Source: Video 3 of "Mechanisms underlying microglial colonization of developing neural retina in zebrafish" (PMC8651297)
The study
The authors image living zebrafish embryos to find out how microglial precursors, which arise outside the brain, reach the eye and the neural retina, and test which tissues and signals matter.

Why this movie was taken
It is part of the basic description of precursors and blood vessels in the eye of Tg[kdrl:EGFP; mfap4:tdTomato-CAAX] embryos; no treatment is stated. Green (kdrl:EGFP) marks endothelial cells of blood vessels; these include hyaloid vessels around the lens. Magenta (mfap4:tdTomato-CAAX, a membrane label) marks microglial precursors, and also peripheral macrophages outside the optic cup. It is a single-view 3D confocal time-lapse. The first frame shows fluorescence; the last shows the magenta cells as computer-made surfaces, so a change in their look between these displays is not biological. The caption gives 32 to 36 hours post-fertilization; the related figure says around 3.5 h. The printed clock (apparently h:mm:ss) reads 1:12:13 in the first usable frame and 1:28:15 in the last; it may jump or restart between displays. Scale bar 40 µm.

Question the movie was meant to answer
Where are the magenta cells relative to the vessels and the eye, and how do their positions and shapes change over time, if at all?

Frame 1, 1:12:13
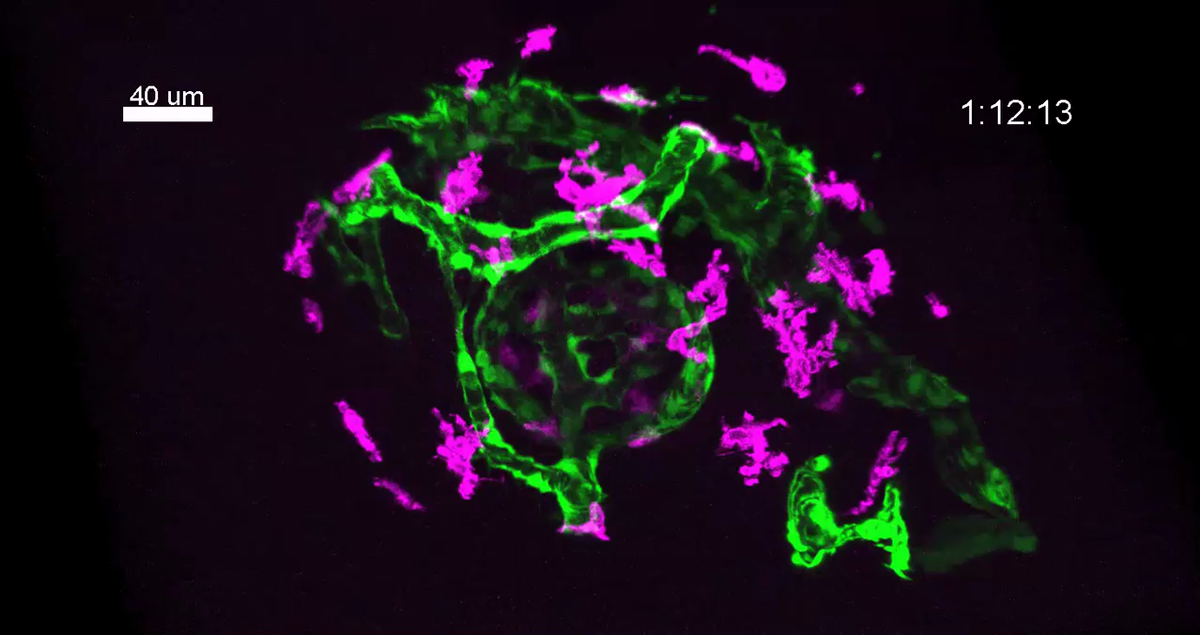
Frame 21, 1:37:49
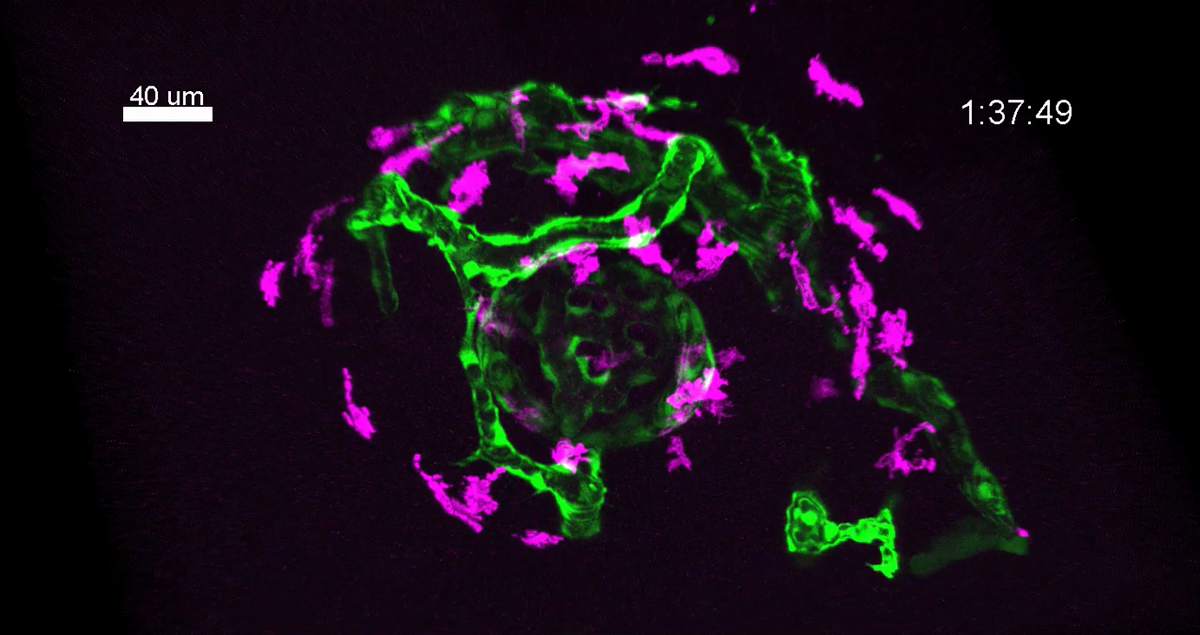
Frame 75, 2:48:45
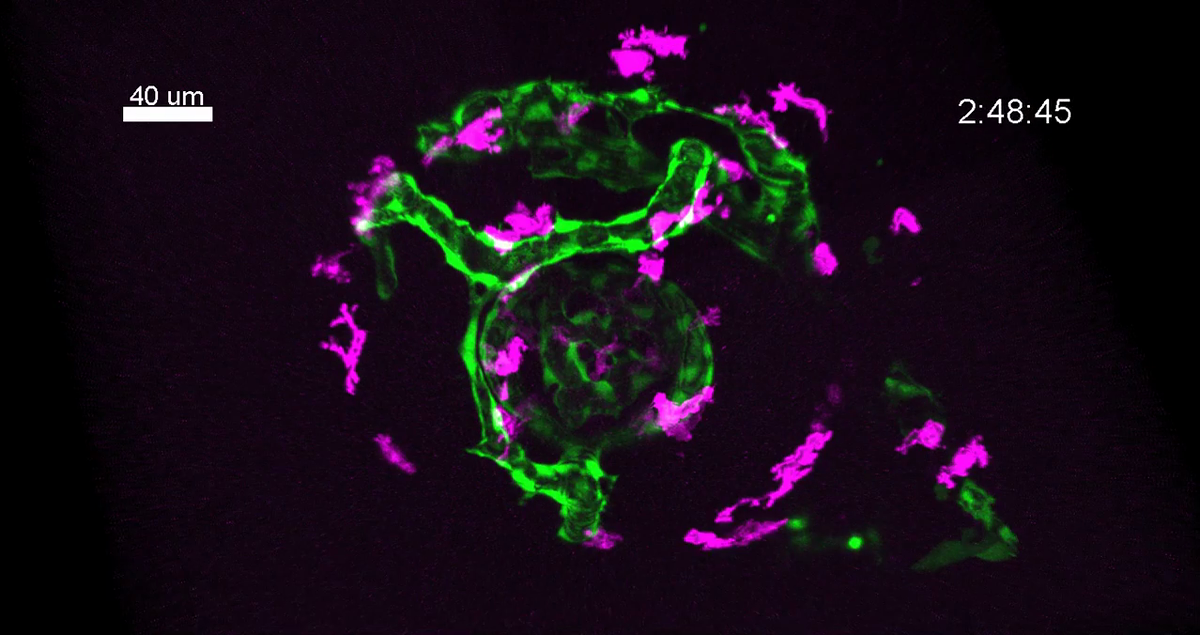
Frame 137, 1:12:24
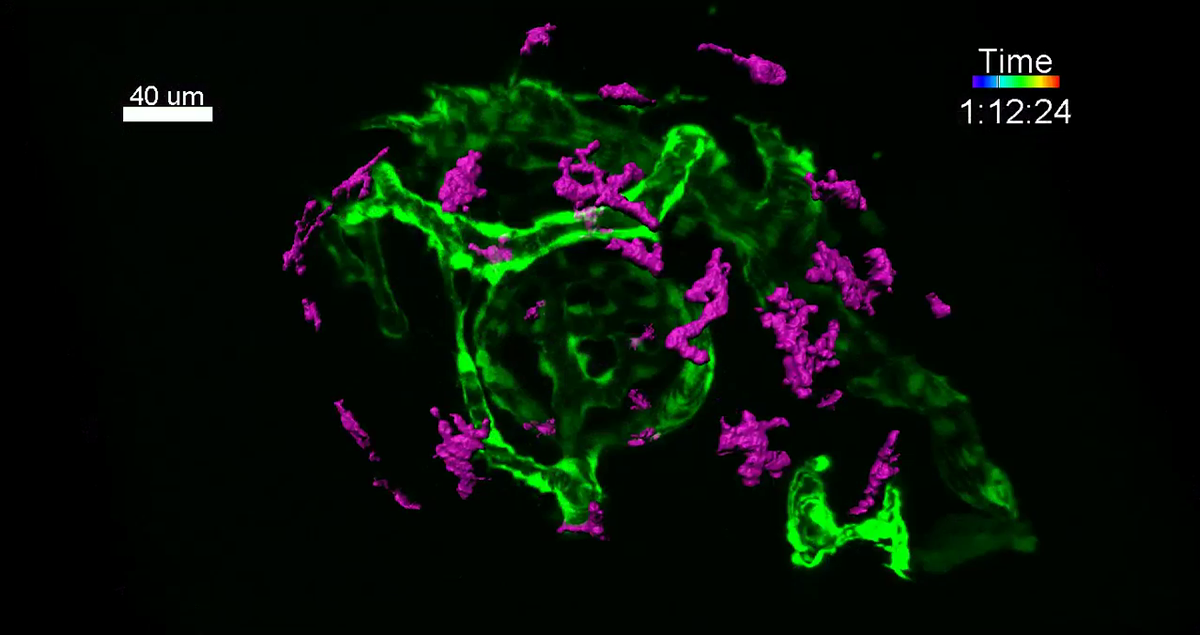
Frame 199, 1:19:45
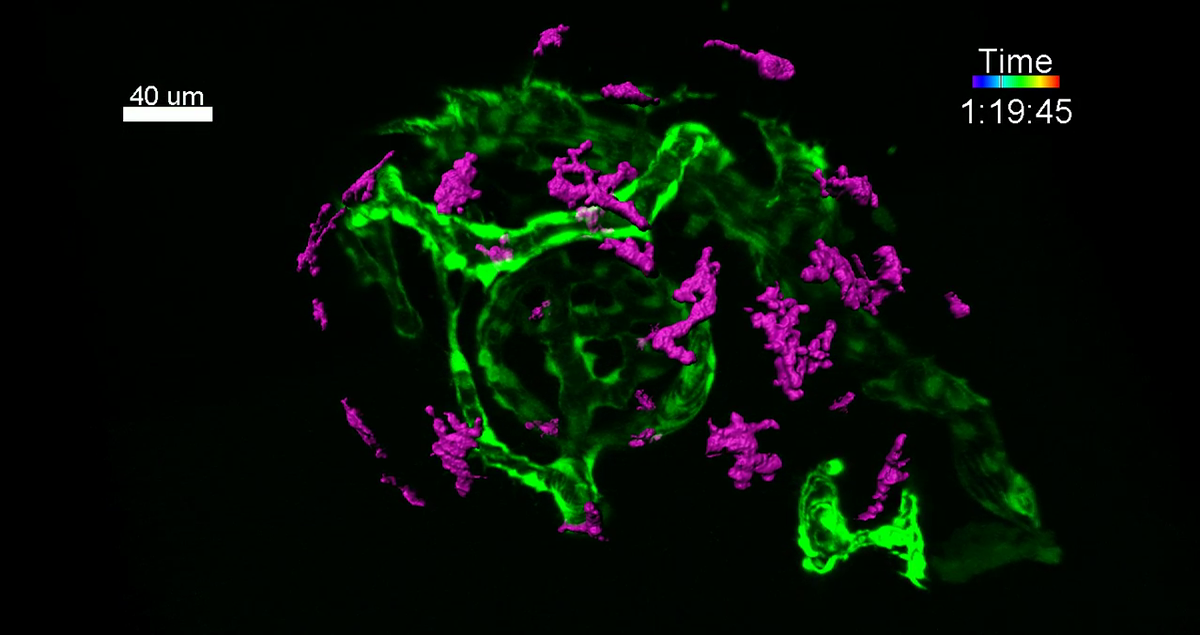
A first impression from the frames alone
A precursor appears to dock on the dorsal vessel and then travel along it in one direction. Seen: at 2:31 a lobed cell lies in the gap dorsal to the vessel. At 2:48 a cell overlaps the vessel near the junction, and a similar body lies progressively farther along the same edge at 3:12, 3:32 and 3:51. By scale-bar estimate the total is about 50 µm in an hour, always in the same direction and with the vessel edge overlapped in each view. This extends the shorter 3:30-3:53 step in the notes. Inference: this is the movie's best time-resolved candidate for vessel-following migration, in contrast to the brief visits elsewhere. Cell identity is uncertain at eight-minute refresh, another body remains dorsally at 2:48, and overlap is not contact.

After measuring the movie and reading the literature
Macrophage lands on eye vessel, follows its curve
In one living zebrafish embryo, one macrophage-like cell settles on a blood vessel on the eye and, seen face-on, moves along its outer edge for about 110 micrometres in about 80 minutes, round a bend; the paper already says such cells use vessels as a scaffold, and its figure colours this cell as a macrophage outside the eye cup.

Two things cannot be settled here: whether the cell touches the vessel in depth, because the rotating view shows only the stack at 1:28, and what drives it. Everything below is one cell in one embryo, seen face-on.

A superficial vessel arches dorsal to the lens; by published anatomy its two ends join at about 31-33 hpf. A lobed mfap4-positive cell waits in the gap dorsal to it until about 2:30, then settles on the wall, flattens and moves along it round the bend.

The observation holds. Each stack is displayed for about six frames, so there is a new one about every eight minutes and all were examined. The cell touches no edge in 3 of 3 stacks before docking and overlaps 13-39 µm of it in 11 of 11 from frame 72. It advances about 112 µm in 80 minutes, pausing once; the first reader's 50 µm was low. Drift is under half a pixel per stack, and a kymograph shows one unbroken diagonal.

The chance tests are good but not overwhelming. Freely rotated vessel lines match in 0.55% of trials, near-parallel ones in 2.8%. The part before a merge with a dim lens-side cell is not significant alone (6.6%); the part after is (1.2%). That merge spans two stacks; brightness and position argue against a swap without excluding it.

The interpretation must shrink. Directed travel was seen in one of two cells tracked: the cell ahead wandered, then moved out only 24 µm, and earlier bodies on the same arm moved inward. Of 57 large bodies counted nearby, 24 touch the edge, about half of them this cell. 'Precursor' is doubtful, because Figure 2B shows a matching body at 3 hr 36' in the colour for peripheral macrophages. The cell heads away from the choroid fissure, so it shows vessel-following, not entry into the retina.

The paper already makes the general claim: its Video 2 caption has cells moving on a superficial vessel as a scaffold, and a centroid there moves about 44 µm in about 21 minutes. Figure 2-figure supplements 2 and 3 do not show this event. Elsewhere, melanoma cells are known to spread on the outer surface of zebrafish vessels. What remains is a measured run by a cell outside the cup. A decisive test would track such cells in 3D at one-minute intervals, measure distance to endothelium, and compare embryos with and without flow.

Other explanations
Overlap in projection only, the cell moving in a plane or groove above the vessel, or along a groove that both follow: about 15%. For: no depth view after 1:28; near-parallel random placements match in 2.8%. Against: moulding to the wall round the bend.

Identity swap with the lens-side cell at frames 98-104: about 7%. For: the masks merge in two successive stacks. Against: the lens-side body is dim before and after, and the bright dorsal body keeps its area and position. A swap would shorten the run to two pieces, of which the first is not significant alone.

Carried by flow or inside the lumen: about 3%. Against: it bulges outside the wall and moves about 1.4 µm/min with a pause. Flow was not imaged.

Drift or vessel growth: <1%. Spliced or repeated frames: repeats are display only; real updates are about 8 min apart.

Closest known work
PMC8651297 (source, opened): nearest. Same: precursors said to move on the surface of superficial vessels, with a movie. Left as new: one measured 112 µm run by a cell the authors class as a peripheral macrophage.
PMC4406013 (opened): names the vessel. A single vessel dorsal to the lens runs from the dorsal radial vessel (drains) to the nasal one (inflow), connecting at about 31-33 hpf. The passages returned did not mention macrophages. That this cell heads for the draining end is inference.
PMC6041265 (opened): human melanoma cells spread on the outer surface of zebrafish vessels; about 0.3 µm/min in co-culture. Same mode, different cell and much slower.
Summaries only, not opened: PMC12339728 (breast cancer cells, abluminal migration), PMC9356012 (vasculature-independent leukocyte entry to brain), PMC5946803 (tumour perivascular macrophages).

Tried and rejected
Could not be run: depth distance; flow direction; finer time steps.
Came out against: 'successive cells going one way' was dropped, since the second cell wanders and then moves only 24 µm, and earlier bodies moved inward. Pre-merge segment alone 6.6%; near-parallel null 2.8%, weaker than the first null of 0.55%. Most large bodies nearby (33 of 57) do not touch this edge. Frame 104 breaks the alignment (82 degrees).
Rejected as causes: drift, repeated or spliced frames, a jump between sampled frames. Swap at the merge examined at three thresholds and by eye: unlikely, not excluded.

